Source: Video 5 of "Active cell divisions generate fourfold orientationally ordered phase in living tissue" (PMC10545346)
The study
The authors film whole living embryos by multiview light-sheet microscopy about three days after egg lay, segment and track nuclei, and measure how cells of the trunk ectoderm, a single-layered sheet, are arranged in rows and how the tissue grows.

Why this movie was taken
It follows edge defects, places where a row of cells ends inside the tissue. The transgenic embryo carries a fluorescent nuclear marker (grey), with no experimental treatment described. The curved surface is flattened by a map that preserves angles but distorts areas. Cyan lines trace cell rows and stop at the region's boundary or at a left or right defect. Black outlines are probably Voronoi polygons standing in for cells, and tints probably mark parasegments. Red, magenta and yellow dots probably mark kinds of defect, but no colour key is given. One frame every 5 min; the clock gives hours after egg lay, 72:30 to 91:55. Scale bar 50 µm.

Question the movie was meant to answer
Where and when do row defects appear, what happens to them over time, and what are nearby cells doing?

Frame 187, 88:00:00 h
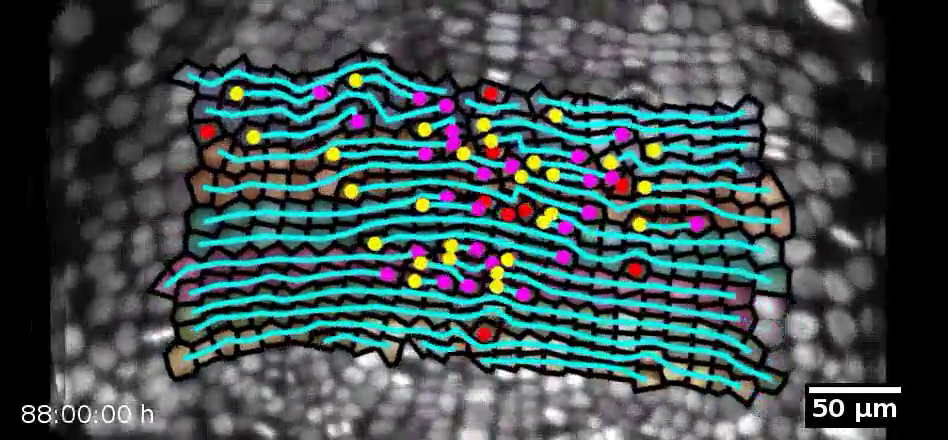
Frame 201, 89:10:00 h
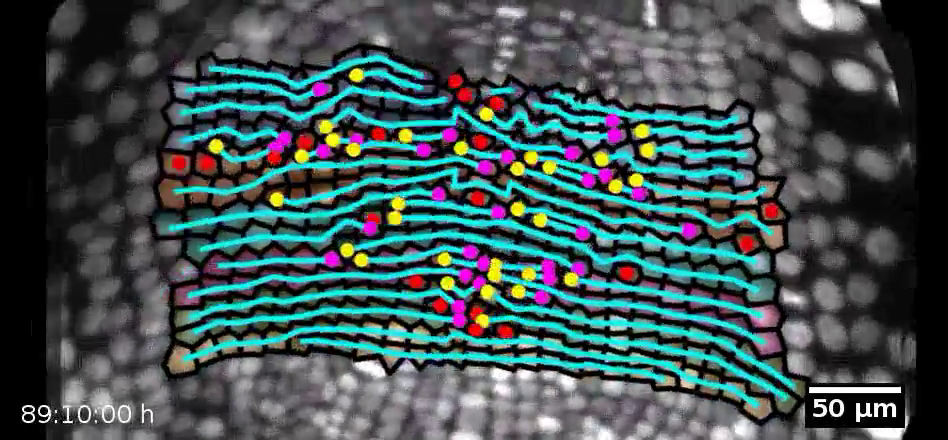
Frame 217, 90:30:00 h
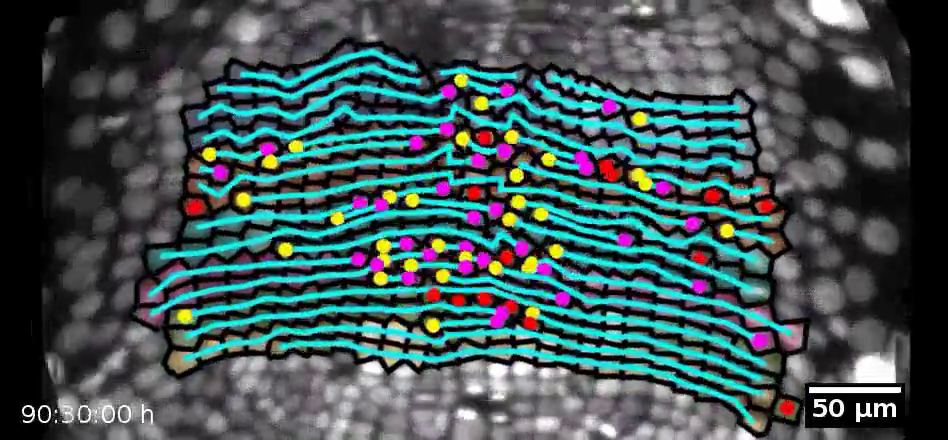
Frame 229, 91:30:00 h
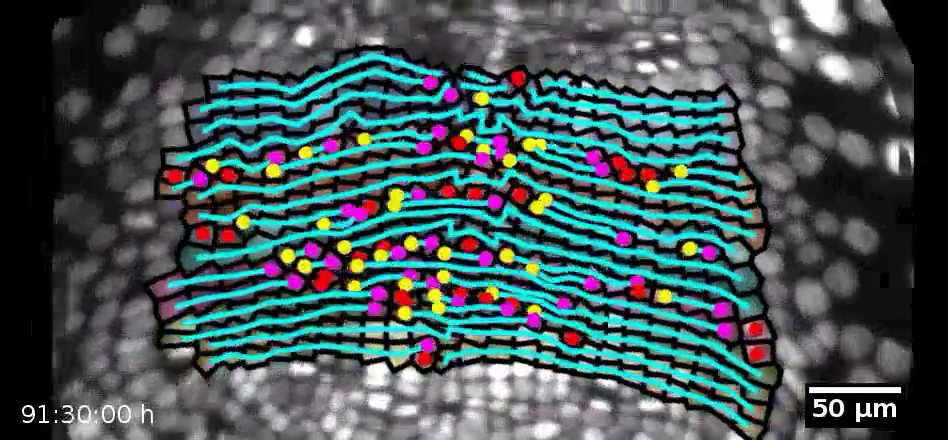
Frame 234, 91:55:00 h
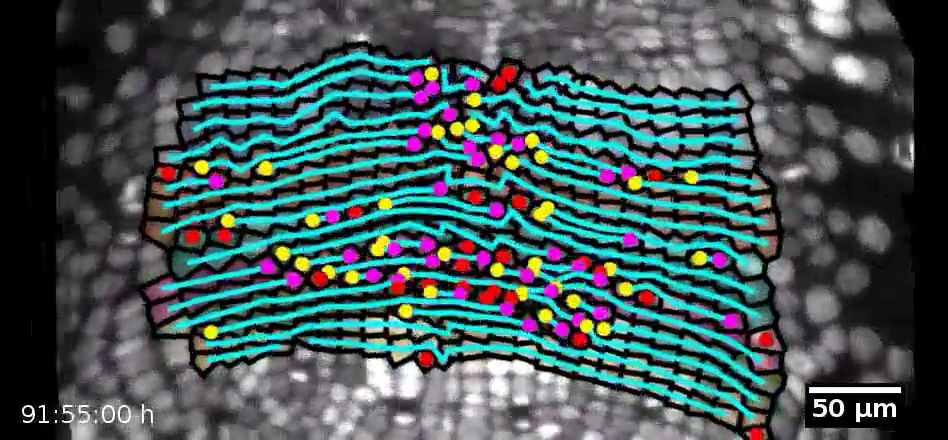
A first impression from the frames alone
The second round runs locally from lateral to medial, suggesting a separate lateral focus. A second-band edge cell has divided by 88:35, leaving a daughter unpartnered until after 90:30. A more medial isolated cell appears in that row only around 89:40, and the row is filled by 90:45. In the third band a cell just beyond the edge has a chromatin plate at 89:10, before the edge cell condenses at 90:30. Isolated cells also appear near the opposite edge ahead of the central front (85:30-88:35 and again near 91:20). This is more than one-cell jitter in a wave from the midline: lateral cells may start the round independently. In earlier lineage work limb-forming cells acquire distinct division behaviour, so a limb-field focus is possible but unmarked here.

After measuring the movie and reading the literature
Division wave loses its order at the flanks
In one band of one crustacean embryo the second wave of cell divisions spreads outward from the midline for about eight cells and then loses its order, so an edge cell divides before its inner neighbours about as often as after them, which does not show a second starting point.

The tests that would settle this, per-cell timing in other bands and embryos and a limb marker, could not be run. What follows concerns one band of one embryo.

The observation is real. On the right flank of the second band the outermost anterior-row cell divides at 88:35 (frame 194), and its daughter stands alone until after 90:30. A posterior-row cell one in from the edge divides at 89:05, and a more medial anterior-row cell at about 89:30.

The best test came from Video 6, which follows one band with each division generation coloured. Matching nuclei to Video 3, the main movie mirrored, showed the same embryo with a clock 3 h late. Tracked divisions then coincide with the three main-movie events, 3 of 3, to the frame. It is the same embryo and tracking, so this confirms timing but is not a repeat.

The second round moves outward at about one cell per hour. About eight cells out, the gradient flattens in 3 of 4 half-rows. The outermost cell divides before its three inner neighbours in 6 of 12 comparisons, after in 5, with one tie: no consistent order. The latest cell lies inside the edge in 3 of 4 half-rows; in the right posterior row the edge cell is last. Backward steps occur in 20 of 46 neighbour pairs all along the rows. Inversions as large as those seen arise under a noisy plateau (p = 0.07 to 0.84).

Against this reading: the left anterior inversion is unlikely under a straight-line wave (p = 0.04), and the right anterior edge cell is 5.4 h ahead of the inner slope. The left flank repeats its first-round order, but the right flank does not; there the edge cell is early because its cycle is short. So no single cause is shown.

A separate lateral focus is not supported: there is no smooth inward sequence, and nothing marks limb identity. The third-band cell beyond the edge is outside the tracked patch, where Methods warn cells may be extra-embryonic.

The paper states a midline-to-dorsal wave and fits lines, though Fig. 3e,f includes some early lateral points. The second embryo's plot shows no obvious early lateral group. Wolff et al. report the same wave with deviations whose details I could not read. What is left as new is modest: a wave over the inner tissue that gives way to scattered division at the flanks.

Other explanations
1. A separate lateral start, limb-related or not (about 12%). For: edge cells are 2-5 h earlier than the inner slope extrapolates in all four half-rows, and the right anterior edge cell precedes 3 of 3 inner neighbours with a short cycle. Against: overall 6 of 12 edge comparisons, no better than chance; no smooth inward sequence (right anterior row, inward: 88.58, 90.58, 89.5, 90.67, 90.0 h); the right posterior row has its edge cell last. No limb marker, so limb identity is untested.
2. A few slow cells just inside the edge, rather than early edge cells (about 10%). For: left columns 3-4 are among the last in both rounds. Against: not clear on the right.
3. Edge cells are a different, partly extra-embryonic population (about 8%). For: Methods say many dorsal boundary cells are extra-embryonic and uncertain ones were excluded. Against: the edge cells were tracked in the row to their second division. Their later fate was not followed cell by cell.
Artefact of row tracing: excluded for the right-flank anterior edge division, where brightening and splitting are visible, and unlikely for the other two, which Video 6 lineage colours match to the frame. Both movies come from the same tracking data, so this is not a biological repeat.

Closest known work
PMC5929908 (Wolff et al., eLife 2018; opened at passages). Same: Parhyale lineages at the same stage; second wave medial to lateral and anterior to posterior, with two notable deviations; central limb-primordium cells later divide faster than peripheral ones (7.1-8.5 against 8.5-16.4 h). Different: that limb difference begins at the four-row stage, after the second wave. The passage on deviations was cut off, so I cannot say whether either is lateral, and novelty is limited by that.
PMC10545346 (source; opened): same embryo, events plotted with straight lines, lateral order not discussed.
Left as new: per-cell first- and second-round times for one band, and the flattening in 3 of 4 half-rows.
Other hits judged by title and opening only.

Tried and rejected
Counting rows inside tint masks of the main movie: orange rough, teal leaked into other bands and was discarded. First assumed Video 6 showed the third band on the same clock; registration showed a 36-frame offset and the second band, so times in checks must be read minus 3 h. Spearman tests on the outermost columns alone were too small. Inheritance of first-round order as a general cause: withdrawn, because it fails on the right flank. A search for malacostracan mitotic waves returned nothing relevant; the last search was refused for lack of calls.

